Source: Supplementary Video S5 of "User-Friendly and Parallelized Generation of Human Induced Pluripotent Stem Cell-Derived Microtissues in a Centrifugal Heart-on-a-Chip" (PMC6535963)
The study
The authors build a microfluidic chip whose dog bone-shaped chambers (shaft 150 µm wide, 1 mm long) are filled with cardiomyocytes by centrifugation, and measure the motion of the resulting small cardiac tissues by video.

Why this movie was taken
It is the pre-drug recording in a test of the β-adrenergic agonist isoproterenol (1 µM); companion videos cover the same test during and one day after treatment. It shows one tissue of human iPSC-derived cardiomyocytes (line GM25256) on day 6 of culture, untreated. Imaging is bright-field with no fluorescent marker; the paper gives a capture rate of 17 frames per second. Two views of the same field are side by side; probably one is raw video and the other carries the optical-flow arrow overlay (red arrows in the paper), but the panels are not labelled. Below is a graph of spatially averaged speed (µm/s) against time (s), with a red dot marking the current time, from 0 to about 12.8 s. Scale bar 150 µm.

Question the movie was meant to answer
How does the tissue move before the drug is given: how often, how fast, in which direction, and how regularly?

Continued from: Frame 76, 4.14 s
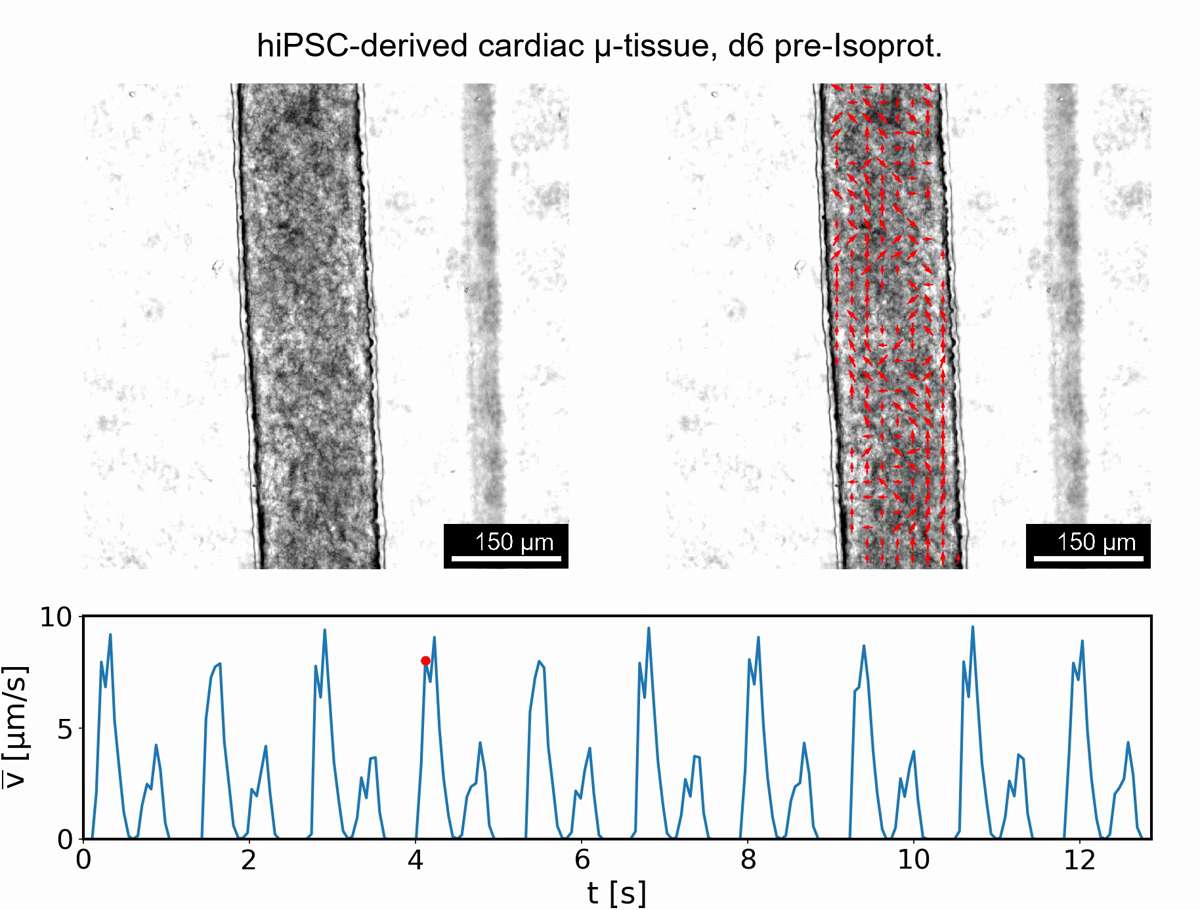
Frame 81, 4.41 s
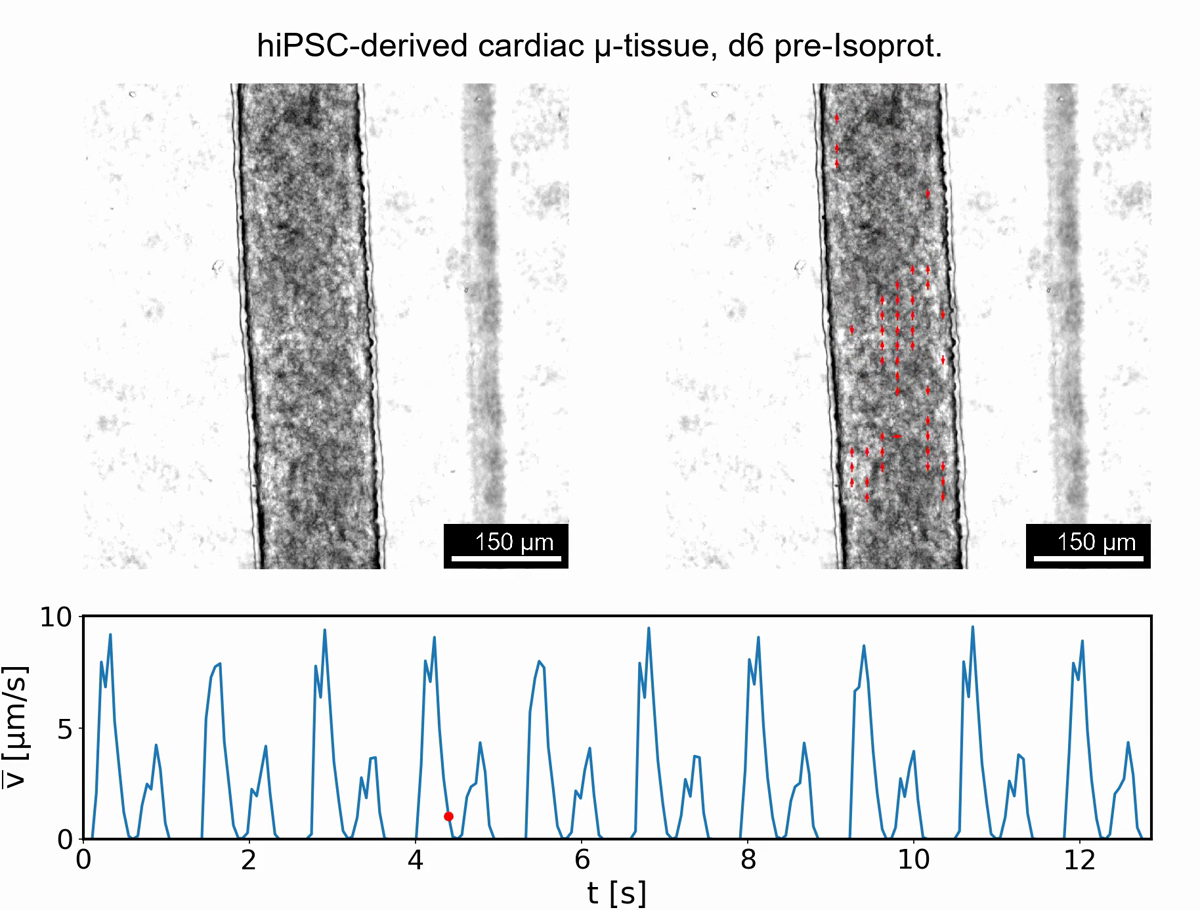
The tissue is completing its fourth contraction, and the cells are near their greatest shortening, where cross-bridge force meets rising recoil and wall resistance. Mean speed dips to about 7 µm/s at 4.19 s as the near half turns back toward the far end ahead of parts of the far half. It peaks near 9 at 4.25 s with almost all cells moving toward the far end, then falls through about 5 and 2.7 to 1 µm/s. The same sequence in beat three supports the turn as part of each stroke.

Speed roughly halves or more at each step, a slower change than the steep onset. Cardiac muscle generally shortens more slowly as load grows, but here the moving region also shrinks, so this average decline partly reflects cells stopping at different times.

For the fourth time the near end quiets first, while mid-shaft and patches in the far half keep moving, finally almost only along the axis. The last core motion is a slight slip back toward the near end. This repeatability favours a fixed local difference in mechanics or contraction duration over random beat-to-beat variation.

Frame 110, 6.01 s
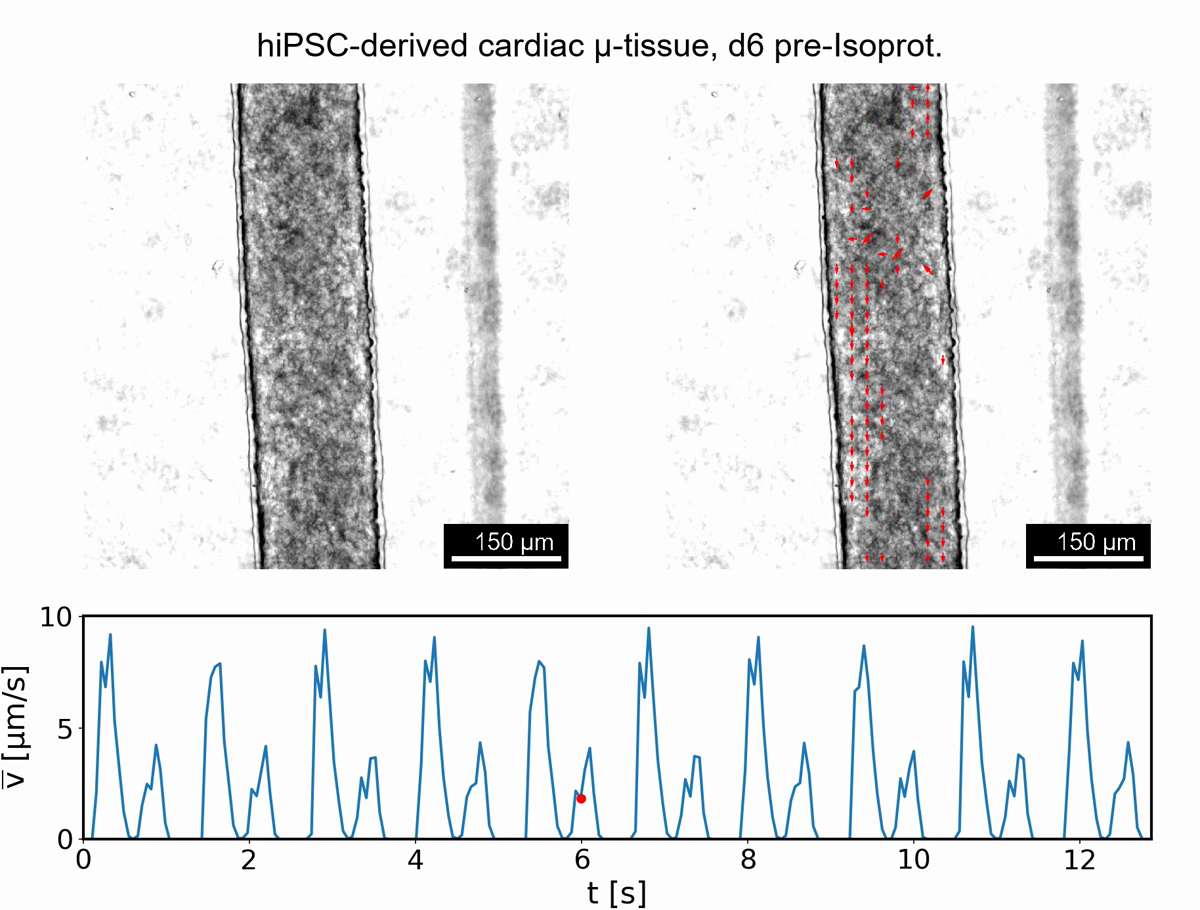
The tissue relaxes from its fourth beat, rests, completes a fifth contraction and is now partway through releasing it. No motion registers at 4.97 s, as expected in diastole. The fifth stroke again involves nearly the whole shaft, first toward the near end (5.41 s) and then toward the far end (5.52 s), and peaks near 8 µm/s without a dip. It closely matches beat two, supporting steady pacing.

Release follows nearly the same map at 4.69 and 6.01 s: a strip along one side wall slides toward the far end, at a tissue average of about 2 µm/s, while the mid-shaft core, the last region moving at 5.74 s, barely registers. Near the opposite wall at the near end, cells already move the other way, so 6.01 s lies at the turn between the two release stages. In the beat-four release the whole shaft then moved back toward the near end, at about 4 µm/s by 4.80 s. The core cells may stay contracted longer, or the strip may have weaker wall attachment or stronger recoil. This repeatability makes random calcium clearance less likely than a fixed local property.

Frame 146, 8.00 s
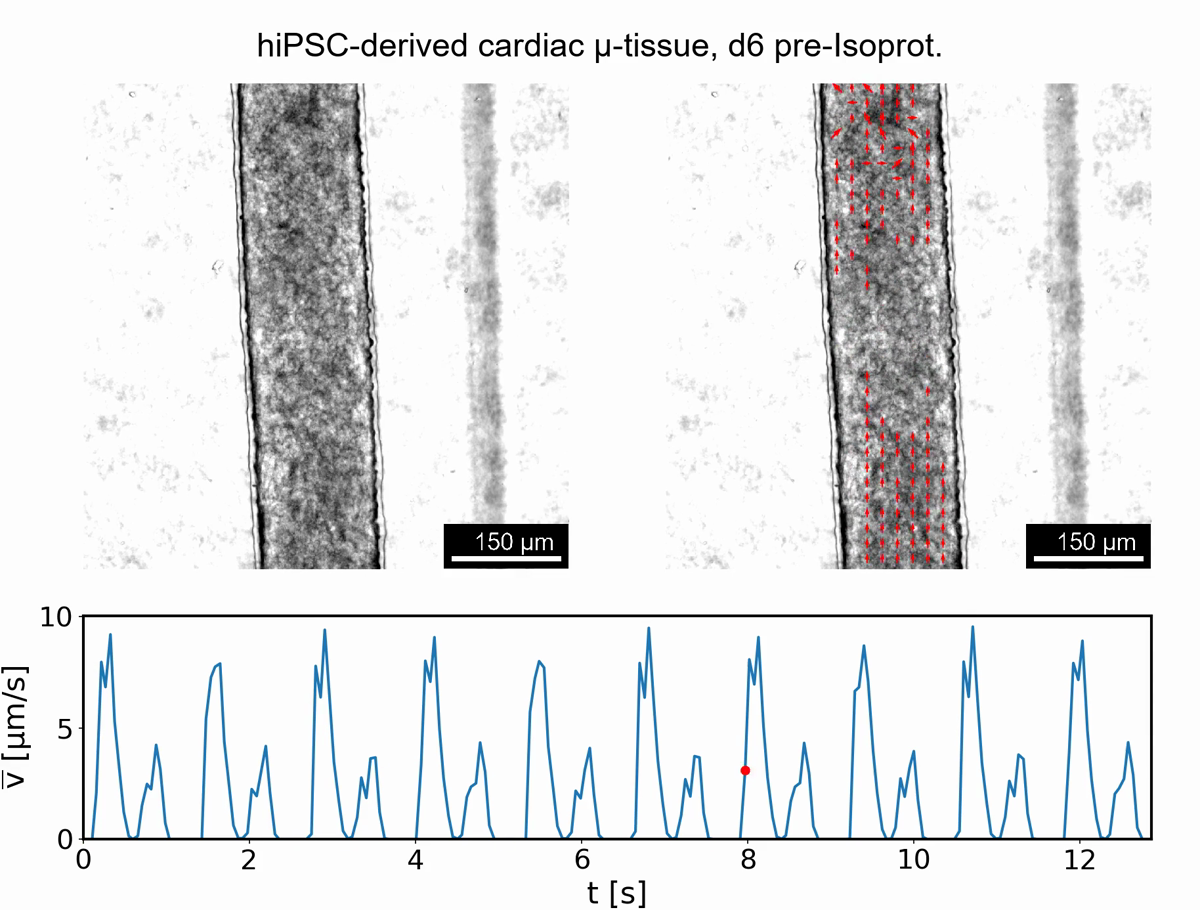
The tissue finishes relaxing, rests, completes a sixth beat and is now starting its seventh, after another interval of about 1.3 s. At 6.68 s, motion is confined to the near end and directed toward it. At 8.00 s, probably 20–30 ms later in the cycle, both ends move toward the near end while mid-shaft is still. Cells at or beyond the near end therefore probably develop force first and stretch the near half, while the far half is compressed.

The near end is also the one already quiet at 7.01 s, when mid-shaft and the far half still move. An earlier mechanical start there could contribute to its early stop. Simple conduction delay is probably too short to explain the lag; pull from cells outside the view, local compliance or contraction timing could.

Between these moments the sixth stroke turned and swept toward the far end (6.84 s). Release at 7.34 s repeats the one-sided strip moving toward the far end, with cells at the near end along the opposite wall already returning. The same division at the same stage of release supports fixed local mechanics or timing.

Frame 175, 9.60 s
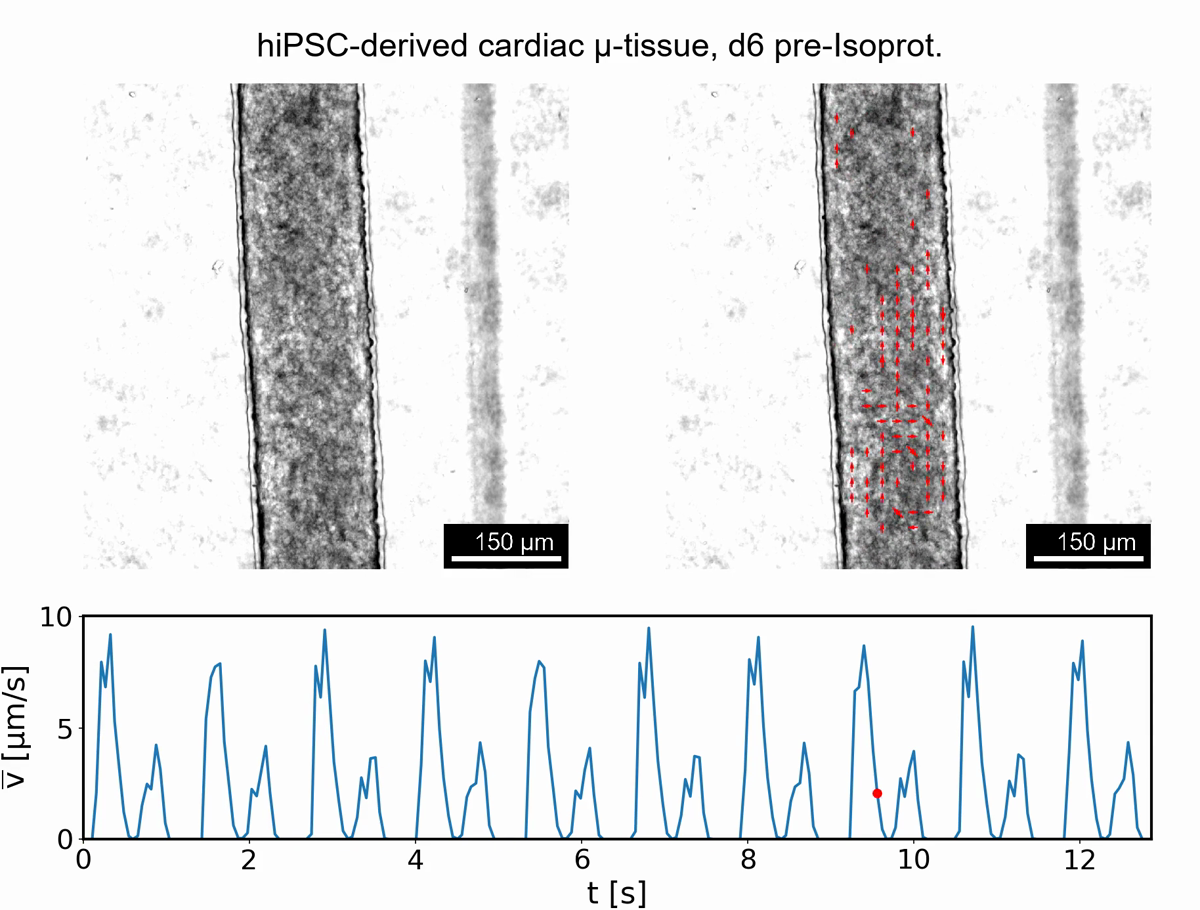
The tissue completes its seventh beat, relaxes, rests without detectable motion at 9.05 s and is now near the end of its eighth contraction, with the interval still about 1.3 s. Both strokes started toward the near end and turned toward the far end. At 8.28 s and again now, mean speed has fallen to about 2–3 µm/s and motion is concentrated in mid-shaft and the far half. There a small patch of cells moves partly sideways while its neighbours move along the axis. Held sideways shifts reach about 0.3–0.4 µm, in opposite senses in neighbouring stretches, so the tissue bends slightly as cells pull or yield in different directions.

Release begins at 8.55 s in scattered strips near both walls while much of the core is quiet. At 8.83 s the last motion lies in two spots, one in the same far-half patch, again with mixed directions. Cells that stop late in contraction and finish release late may have a longer calcium transient, though slow recoil could do the same.

Beat eight has a shoulder and peaks near 8.7 µm/s, unlike beats two and five. Three beats span slightly less than 71 frames, so the sampled phase shifts a little each time and may catch the turn of direction differently.

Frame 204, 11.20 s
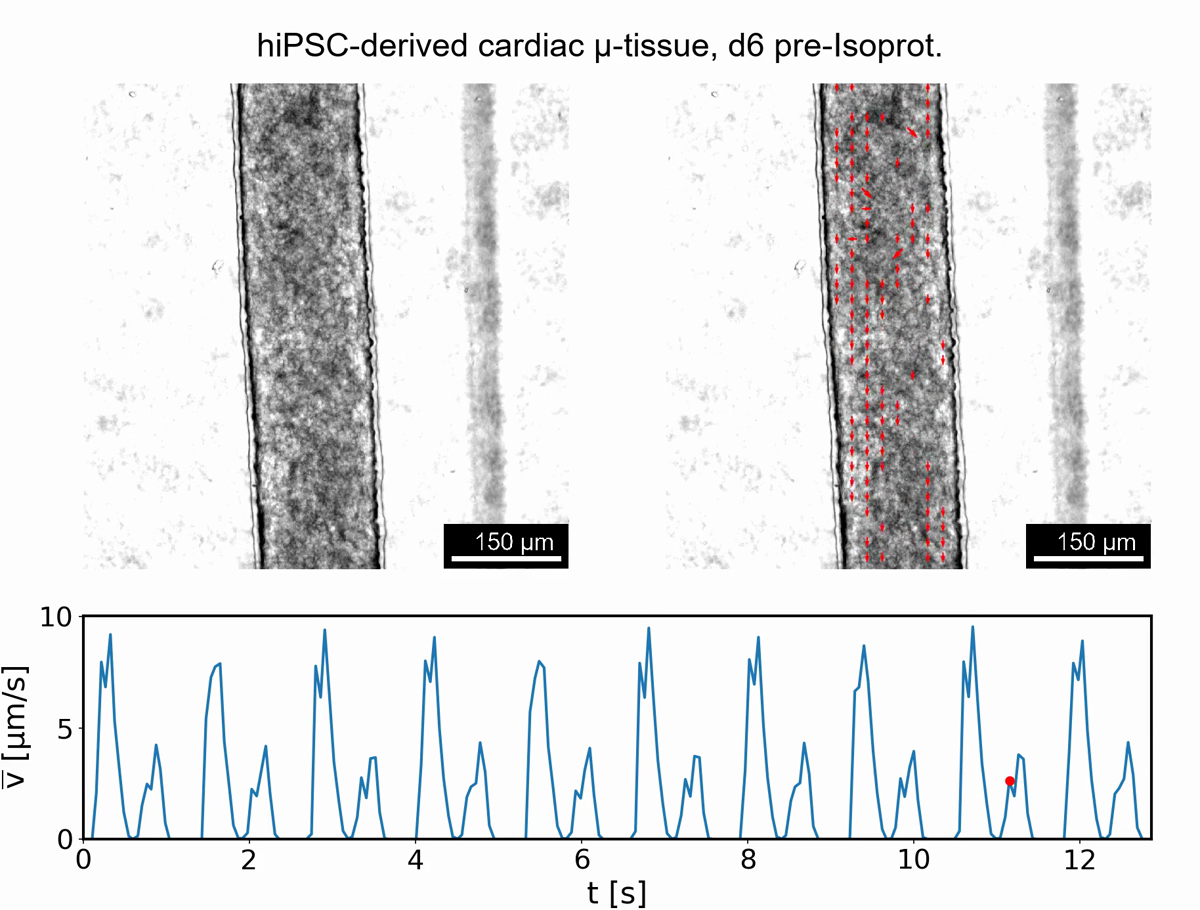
The tissue releases its eighth beat, rests, contracts a ninth time after another 1.3 s and is now in the first stage of release. Only two isolated spots, one in the far half, still register at 10.15 s, and none does at 10.37 s, consistent with diastole. By 10.65 s nearly the whole shaft moves toward the near end at about 8 µm/s. One sample later directions are split, the near half turning back first, and the stroke ends displaced toward the far end.

Contraction again ends in mid-shaft and the far half, including the patch moving partly sideways. Release at 9.88 s and now, at about 2.6 µm/s, follows an almost complementary map: one wall strip and parts of the opposite wall slide toward the far end, while much of the core is quiet. The core does move a little, but only about half as far as the strip. Probably cells toward the near end and along the wall let go first, so tension farther along draws them over until it too gives way. Weaker wall attachment could produce the same order. Such repeatability makes these regional differences part of the untreated baseline.

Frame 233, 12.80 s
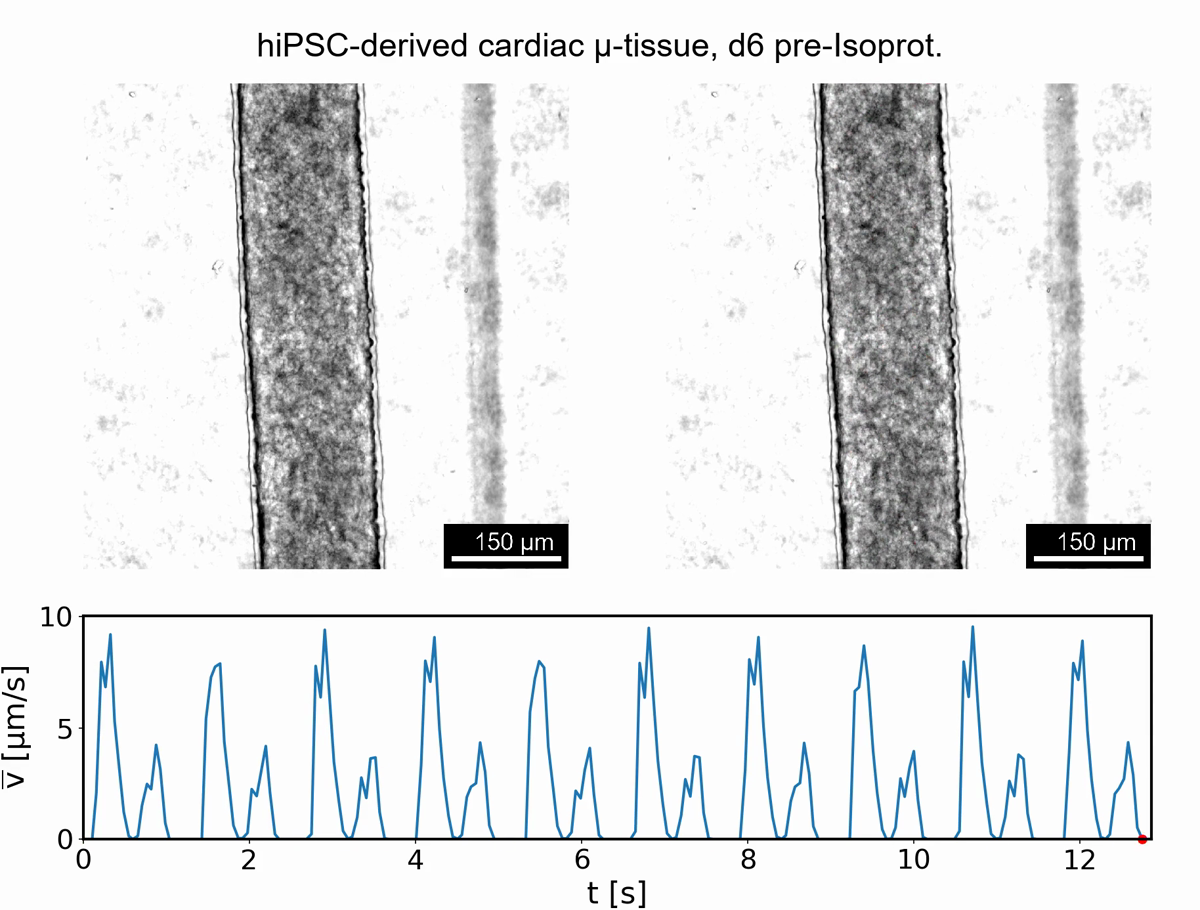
The tissue completes its tenth beat and is back at rest, so the recording ends as it began, in presumed diastole. After quiet at 11.48 s, following the return stroke toward the near end at 11.31 s, the cells contract along nearly the whole shaft. At the dip, 12.03 s, the near half already moves toward the far end while parts of the far half still move toward the near end, with oblique or sideways motion between; one sample later nearly all move toward the far end. Regions again pull against each other at the turn. Motion ends in mid-shaft and the far half, then release starts in the wall strip at 12.52 s, as in earlier beats. By 12.80 s the cells lie within about 0.1 µm of where the first beat started, so the tissue regains its length and position.

Ten beats spaced about 1.3 s apart, with no visible skipped or extra beat and intervals alike to within the sampling step, suggest stable spontaneous pacemaking without the drug. If isoproterenol acts as expected, beats should come closer together, and phospholamban phosphorylation could speed calcium reuptake and relaxation, though immature iPSC-derived cells may respond weakly. Speed alone cannot show a change in force.

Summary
The strip of human iPSC-derived cardiomyocytes beats spontaneously as a unit. In such cells, calcium-triggered actomyosin contraction is normally synchronised through gap junctions, though neither calcium nor voltage is measured here. The tissue starts at rest (0.00 s) and completes ten similar beats by 12.80 s.

In each beat, motion begins near one or both ends of the visible shaft (0.17, 6.68, 8.00 s) and within about 60 ms carries nearly its full length toward one end, the near end (0.22, 4.14 s). Within about 0.1 s the stroke reverses (0.28, 2.87, 12.03 s) and sweeps toward the far end (0.33, 2.92 s). It leaves the shaft about 0.1% shorter, with its near half displaced toward the far end. Contraction lasts about 0.45 s and ends unevenly: the near end quiets first, while mid-shaft and the far half move longest (0.50, 1.77, 4.41, 9.60 s). After a brief near-standstill, release has two opposed stages. A strip along one side wall and patches along the other slide farther toward the far end (0.72, 4.69, 11.20 s), then most of the shaft returns toward the near end (0.88, 4.80, 11.31 s), probably as calcium clearance and elastic recoil restore length. The tissue then rests, presumably in diastole (3.70, 9.05, 11.48 s).

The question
The movie answers it clearly for this one tissue. It beats every 1.3 s by the graph's clock, or 46 times per minute, with ten evenly spaced beats (1.29–1.32 s) and none skipped or added. Mean speed peaks at about 8–9.5 µm/s in contraction and 4 µm/s in release. Sampling about every 55 ms blurs true peaks, and finer interval variation is beyond it.

Direction is mainly along the shaft but not single: near end, far end, farther toward the far end, then back to rest. Because the stroke reverses, the 2 µm of summed path greatly exceeds net displacement (about 0.5 µm) and shortening, so mean speed does not measure shortening. Sideways shifts reach about 0.4 µm. In the companion recordings the interval falls to about 0.5 s under isoproterenol and is again about 1.3 s a day later, so this baseline is recoverable. Thirteen seconds cannot show long-term stability.

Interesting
First, each contraction is a two-way pull. Force may rise first at or beyond the near end, then farther along; conduction across 1 mm is probably too quick (about 10 ms at the 9–11 cm/s of paced monolayers, PMC7844414) to explain a 0.1 s turn by itself. I am confident of the reversal, not its cause. Fast imaging of the whole chamber, pacing each end in turn, would test whether the order follows activation or stays fixed.

Second, release begins near the walls while the core lags (4.69, 7.34, 11.20 s). Wall cells may relax earlier, recoil more or attach less firmly. I am confident of the pattern, not the cause. Calcium imaging with strain mapping, and altered wall coating, could separate these.

Third, the near end stops first and the far half last, beat after beat. This could reflect a gradient in action potential duration, calcium clearance or load. I am fairly sure it repeats. Voltage mapping and recording above 100 frames per second would test it; the mid-contraction dip is the moment of reversal and is missed in beats two and five, probably by sampling.

